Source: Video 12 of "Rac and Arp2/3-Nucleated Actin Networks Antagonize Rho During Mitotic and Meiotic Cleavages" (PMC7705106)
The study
The authors change the activity of the small GTPase Rac and of the Arp2/3 complex, which nucleates branched actin, in sea urchin embryos and sea star oocytes, and film actin, active Rho and microtubules during cell division.

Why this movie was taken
It is a combined treatment in the meiosis I series. A single bat star (Patiria miniata) oocyte, matured with 1-methyladenine, expresses constitutively active Rac (Q61L) and is in 100 µM CK-666, an Arp2/3 inhibitor. White is rGBD-GFP, a rhotekin-based sensor that labels zones of active Rho; red is mCherry-EMTB, which labels microtubules, including the meiotic spindle. One panel, no labels, clock or scale bar in the frames. Spinning disk confocal, a 20 µm medial slab (0.5 µm steps) every 30 s, 32 frames, so about 15 min if no frames were dropped; 14°C. The movie was identified from its file number and single-panel layout.

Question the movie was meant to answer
With active Rac present and Arp2/3 inhibited, where and when is Rho active in the oocyte, does the oocyte change shape, and does it form a polar body?

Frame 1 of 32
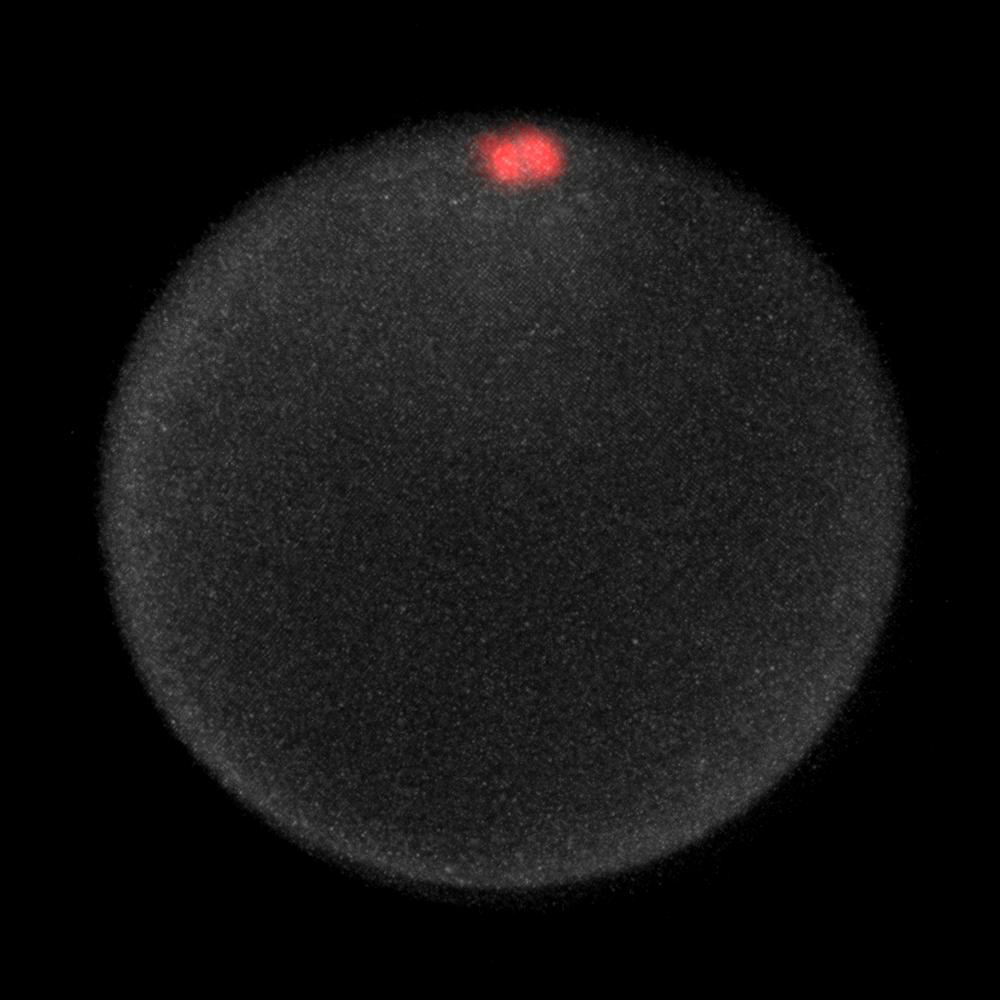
The oocyte is late in meiosis I, with its spindle parked at the animal pole but cytokinesis not yet under way. EMTB marks a compact microtubule mass just beneath the surface, with no polar body outside it. It is too blurred to tell metaphase from early anaphase, or which way the spindle axis points.

In normal sea star oocytes, known from other work, falling Cdk1 activity lets Rho turn on, probably through the GEF Ect2, in a band that sweeps the cortex from vegetal to animal pole (PMC5636809). Myosin follows, giving a travelling contraction. At the animal pole, Rho activity settles into a ring around the outer spindle pole, and this ring pinches off a tiny polar body, leaving the egg nearly all its cytoplasm.

Rac generally opposes this programme, partly by driving Arp2/3 to build branched actin. Here Rac is locked on while CK-666 blocks Arp2/3, so the movie asks whether Rac needs branched actin to restrain Rho and cytokinesis.

Rho is still quiet at the cortex: rGBD is dim and grainy throughout the cytoplasm, and the slightly brighter, broad periphery is not a sharp cortical zone, so it is probably mostly unbound sensor. rGBD is also modestly enriched over the spindle; the companion oocytes with wild-type and active Rac show this too, so it is probably sensor held among the spindle microtubules rather than a cytokinetic zone. The smooth, rounded outline likewise shows no local contraction.

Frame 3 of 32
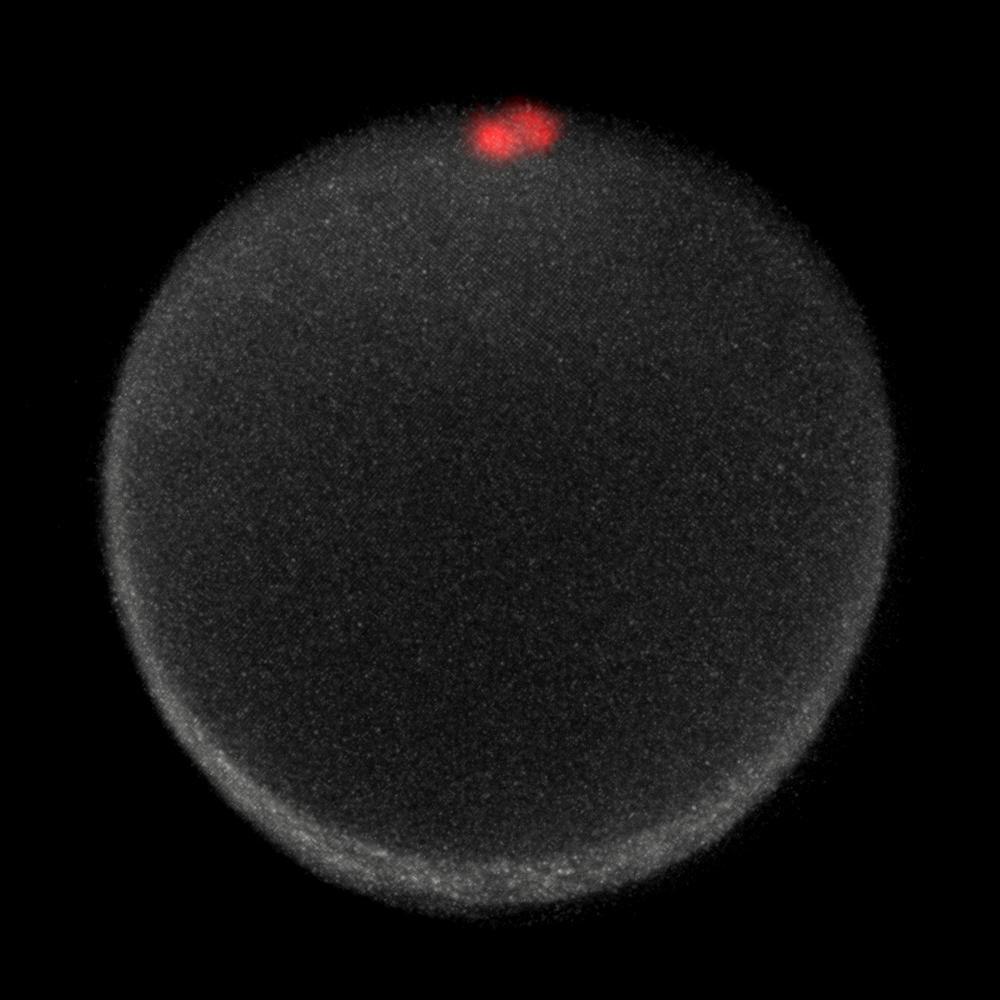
Rho has switched on at the vegetal cortex, opposite the spindle, so the contraction programme has begun there despite active Rac. Within about a minute, rGBD rises from background to a thin rim and then a bright crescent centred on the vegetal pole, with dimmer arms reaching up both flanks to about the equator. Its breadth partly reflects curved cortex projected through the slab. The starting place fits the normal Ect2-driven wave, probably because Cdk1 activity falls last around the animal pole, where the nucleus broke down. The vegetal pole has not yet dimmed, so this is activation spreading, not yet a band travelling.

The oocyte narrows slightly at the equator and lengthens along the animal-vegetal axis, probably from rising cortical tension, with no furrow. The spindle now abuts the surface, and its EMTB mass resolves into two lobes, suggesting anaphase separation, although a slight turn could also reveal them. The lobes lie obliquely, more side by side than stacked. No Rho ring surrounds them yet.

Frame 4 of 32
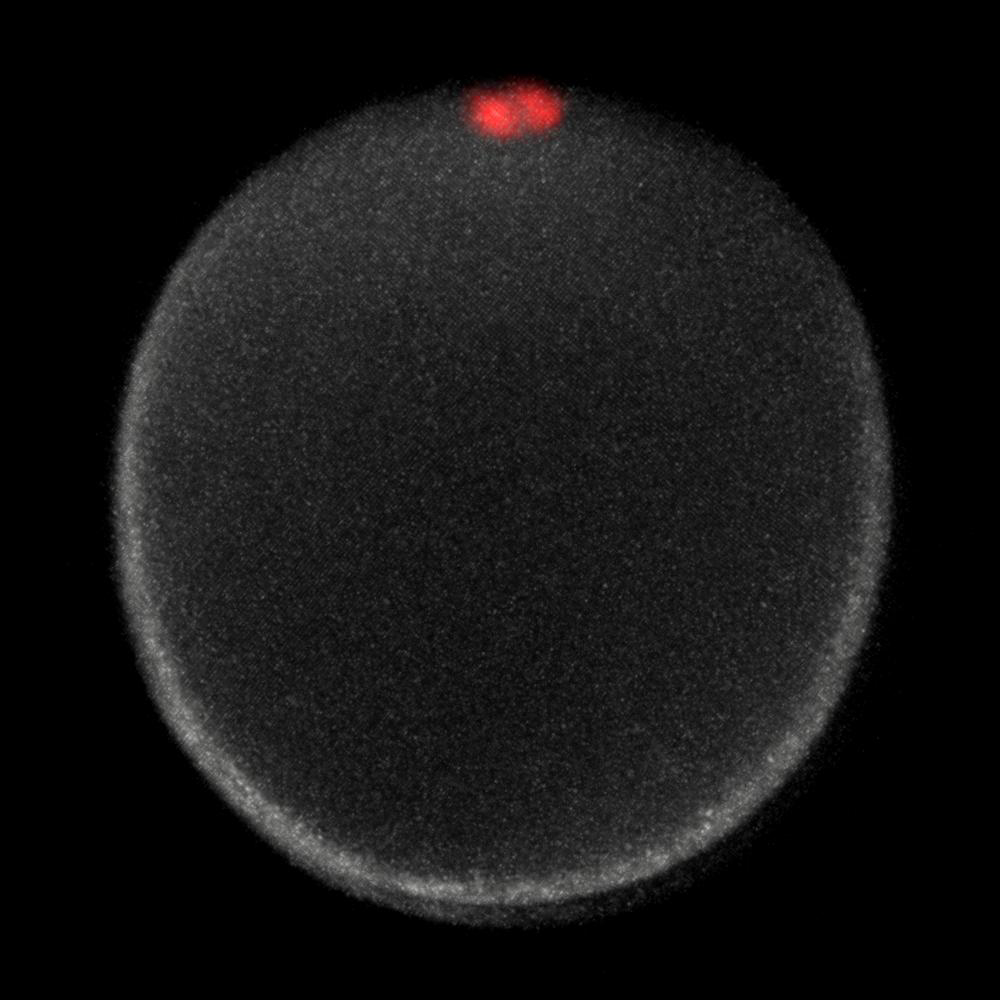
Rho activation is now moving as a wave front: it spreads toward the animal pole while still building at the vegetal pole. Over about 30 s, rGBD brightens along both flanks and its arms pass the equator. The vegetal cortex also strengthens by about a quarter at its peak. The broad vegetal crescent resolves into a bright inner line with a fainter layer outside it, which is probably curved cortex at another depth in the slab rather than Rho switching off, so the wave has no rear yet.

The oocyte narrows further across the equator and lengthens toward both poles, by roughly 3%, consistent with Rho-driven myosin tightening the flanks and pushing cytoplasm toward the less contractile ends. The spindle moves outward with the animal surface. Its two EMTB lobes now lie nearly level, side by side beneath the cortex, with no clear further separation. The animal cortex shows no Rho ring or polar body bulge yet.

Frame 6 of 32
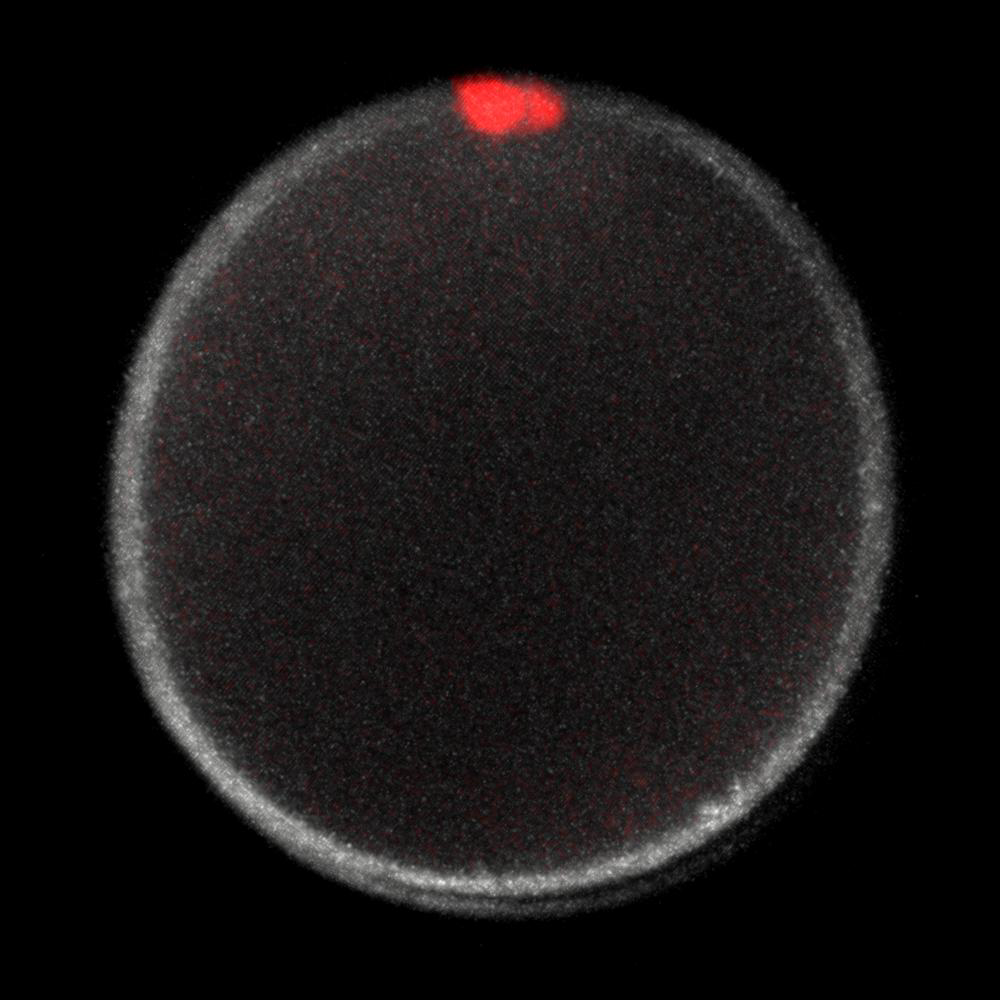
Rho activation has swept over almost the whole cortex without shutting off behind the front. In about a minute the front runs from just past the equator to the shoulders of the spindle. rGBD tapers off only near the animal pole, and the left flank is brighter than the right. The vegetal cortex stays brightest and is still gaining; the fainter line outside it, now split off by a dark gap, is probably surface at another depth in the slab. Rho looks globally active rather than confined to a narrow travelling band. Either inactivation is slow, perhaps because Arp2/3 actin normally helps it, or the rear of a broad wave has not yet formed.

The oocyte stops narrowing at the equator, as expected if tension is now more even around the cortex. A rough bright patch on the vegetal flank may be buckling cortex. The spindle's left lobe looks larger and seems to touch the surface, but EMTB speckle appears throughout the cytoplasm at the same moment, so this is probably an over-bright exposure and says nothing about microtubules. No ring or bulge has formed.

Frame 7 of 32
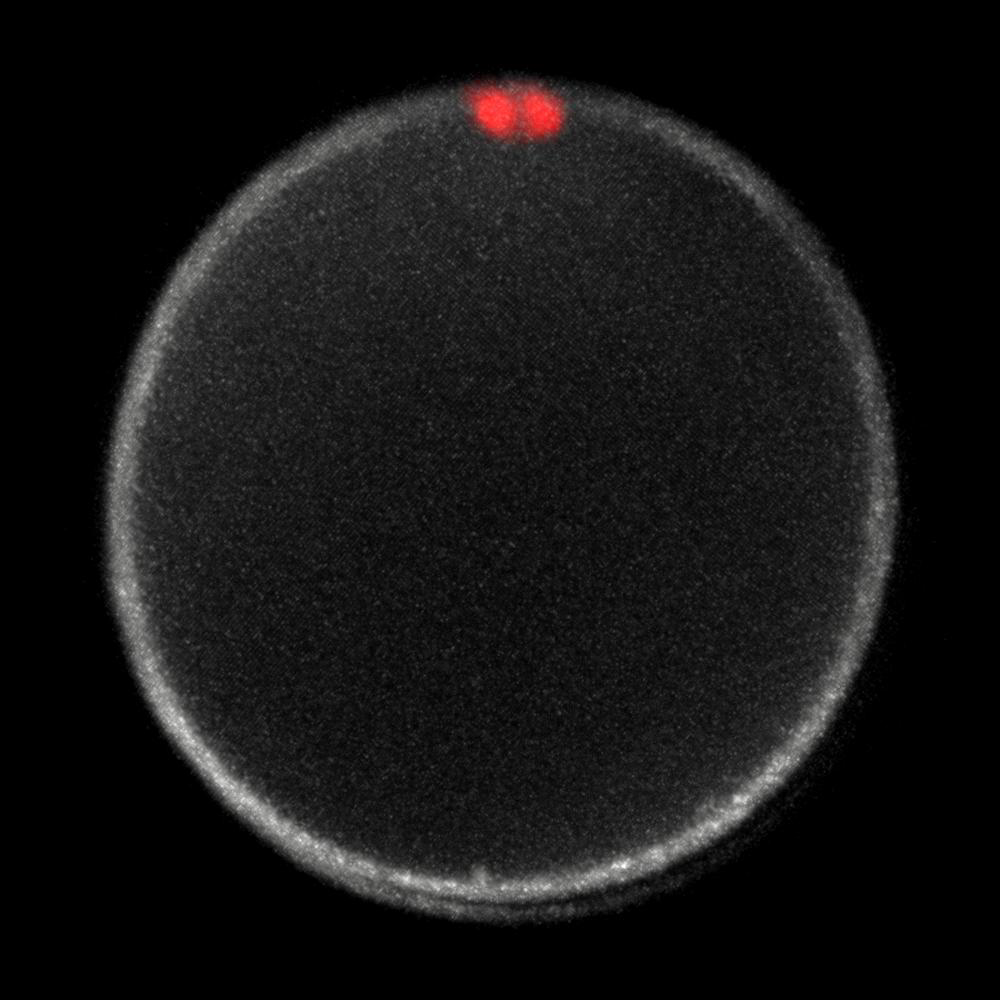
Rho stays active around most of the cortex, and its front is now edging forward slowly. Over about 30 s the continuous rGBD rim changes little at the equator, but it gains some strength near the spindle and on the vegetal flanks. It is strongest over the vegetal half and tapers off at the shoulders of the spindle, leaving the animal cap weak. Without a clear dim rear, this still looks like sustained activation rather than a narrow travelling band, though shutdown may simply be late. The rough patch on the vegetal flank has softened, so the cortical buckling I suggested was at most transient.

The oocyte widens very slightly at the equator, a change too small to show more than the end of the earlier narrowing.

The spindle now resolves into two similar, rounded EMTB lobes side by side beneath the cortex, which favours anaphase half-spindles lying roughly parallel to the surface. If this orientation is real, neither pole points clearly outward, which could hinder polar body formation. No Rho ring or bulge has appeared.

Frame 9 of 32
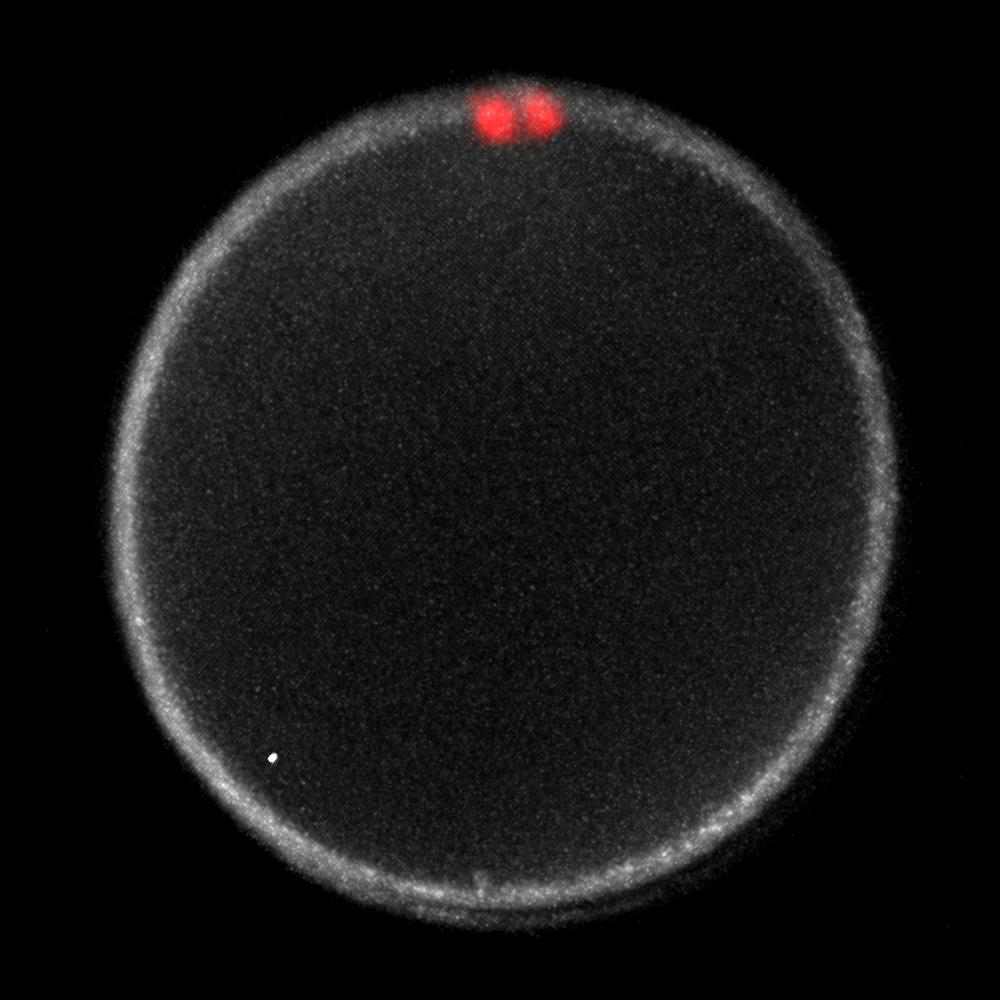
Rho activity is creeping into the animal cap while easing at the vegetal pole, so the wave is still travelling, slowly and with a very broad back. Over about a minute, rGBD strengthens along both shoulders of the spindle and closes in on it from either side. The vegetal rim loses some brightness, leaving the cortex more evenly lit. The vegetal decline is modest, and Rho is far from off there. It could be the start of shutdown, or active Rho settling to a lower level once Ect2 is available over the whole cortex. The deep cytoplasm has dimmed by more than a third since the start, consistent with sensor being drawn onto the active cortex.

The outline changes little, as expected if contractility is now nearly uniform and no region yields to another.

The EMTB lobes are smaller and more clearly separated by a dark gap, though their centres barely move apart. The half-spindles are probably losing midzone microtubules or shortening, but a slight tilt could look the same. The signal around them is diffuse, with no focused Rho ring and no polar body bulge.

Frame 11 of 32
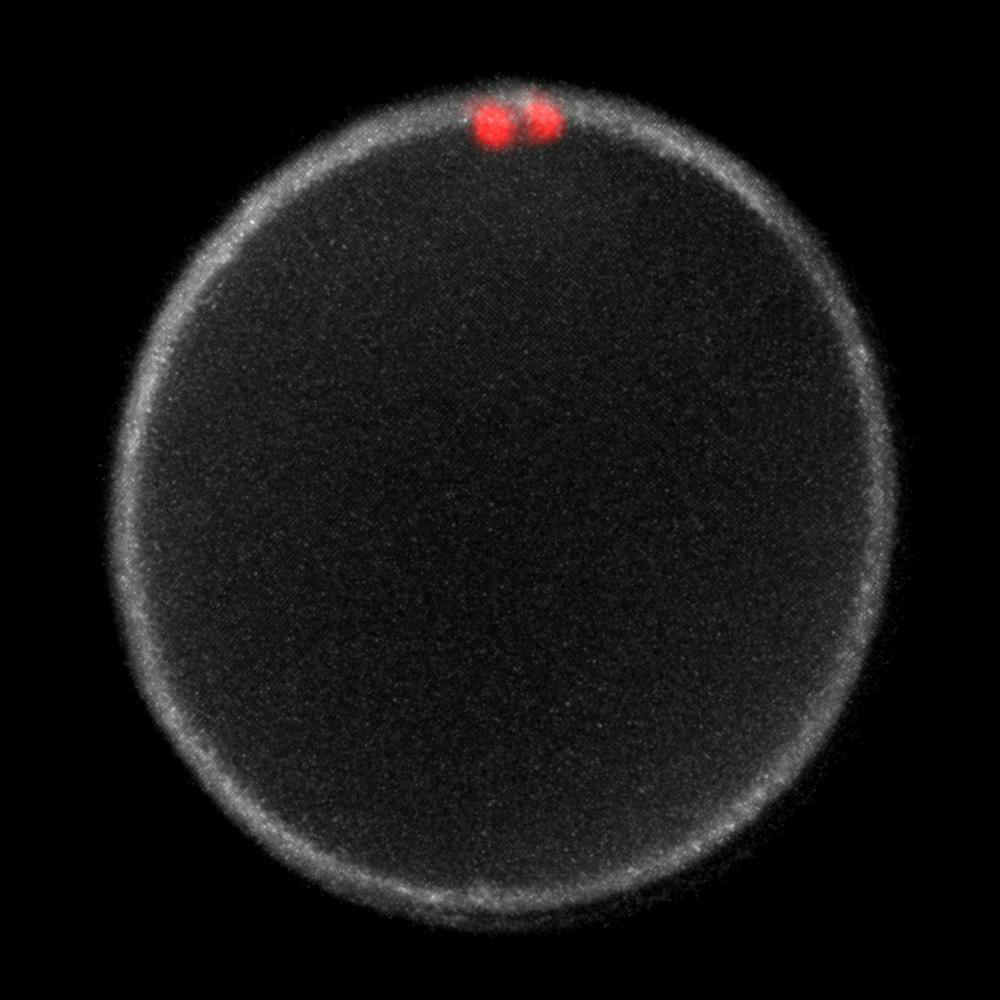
Rho activity is shifting from the vegetal cortex into the animal half, so the wave now has a rear as well as a front. Over about a minute, rGBD steadily fades along the vegetal rim and lower flanks while strengthening on both shoulders of the spindle, which are now among the brightest cortex. This uneven change argues against uniform bleaching: shutdown follows activation, but late, leaving a very broad band. In other sea star oocytes, shutdown depends on feedback downstream of Rho kinase (PMC5636809) and on the RhoGAP RGA-3/4 recruited with new F-actin (PMC9206115). With Arp2/3 inhibited, formin-built actin could supply this, though residual Arp2/3 activity remains possible.

The oocyte stays slightly elongated, with no clear constriction travelling with the band, so its contractility is probably too spread out or too weak to deform it strongly. It is about 7% longer than wide; the DMSO oocyte in a companion movie reaches about 20%.

The two EMTB lobes part slightly further and sit marginally deeper, still side by side, consistent with continuing anaphase. A compact bright spot of rGBD has appeared in the animal cortex between and just outside them, now at least as bright as the spindle's shoulders. It marks Rho activity at or near the spindle midzone as the wave arrives, but it forms no visible ring and no bulge.

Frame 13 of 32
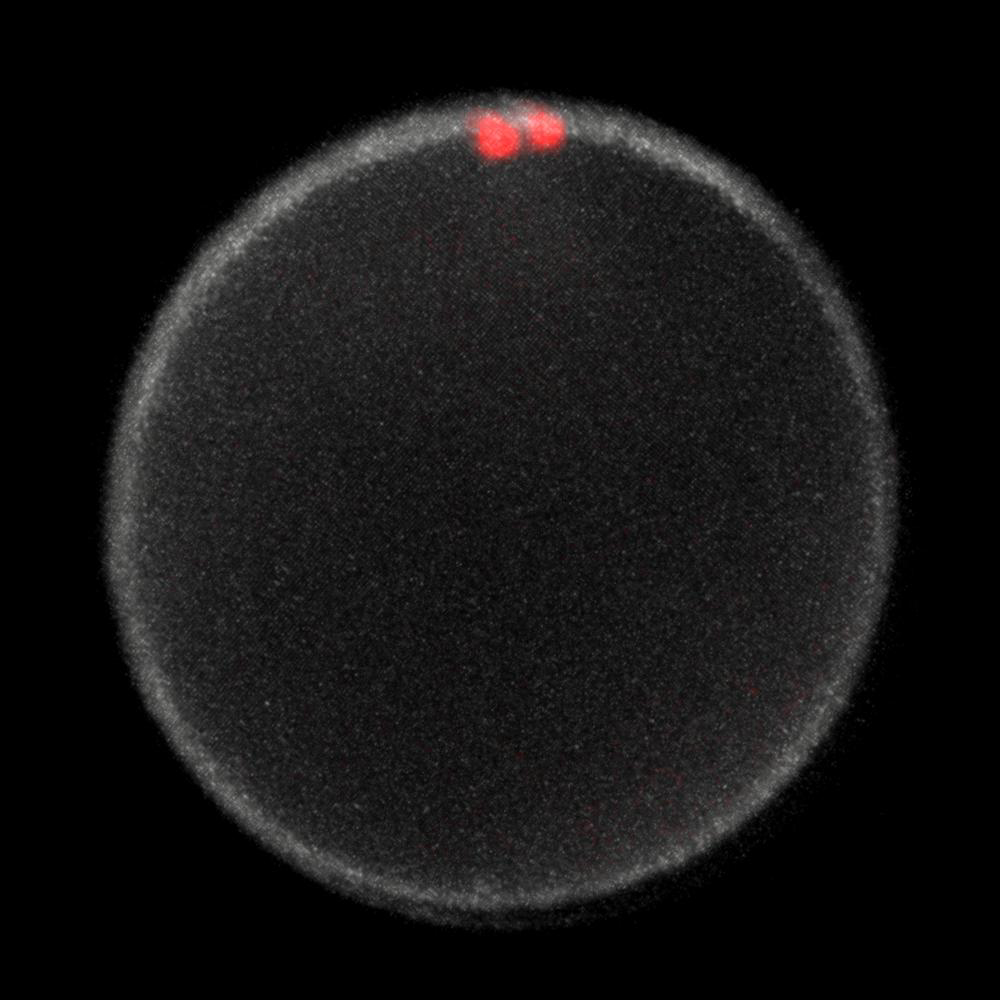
Rho is now shutting down across most of the cortex, with its remaining activity concentrated around the animal pole. Over about a minute, rGBD fades along the vegetal rim and both flanks into a dimmer, more diffuse band. The shoulders of the spindle also begin to weaken, the left more than the right. The broad rear of the wave is therefore following the front toward the animal pole, so inactivation still works with CK-666 present. Bleaching cannot explain it, because the deep cytoplasm brightens as the rim dims, as expected if sensor is coming off the cortex.

The oocyte shortens slightly along the animal-vegetal axis, mainly because the animal surface and spindle sink inward, while the equator barely widens. This fits contractile tension rising in the animal cap as the rest relaxes, though the shape change is small.

The two EMTB lobes stay side by side and keep the slightly wider spacing they had reached. The rGBD spot between them near the surface holds and strengthens a little while the rest of the cortex fades, so Rho is lasting longest at the spindle midzone. It forms no clear ring, and no polar body bulges out.

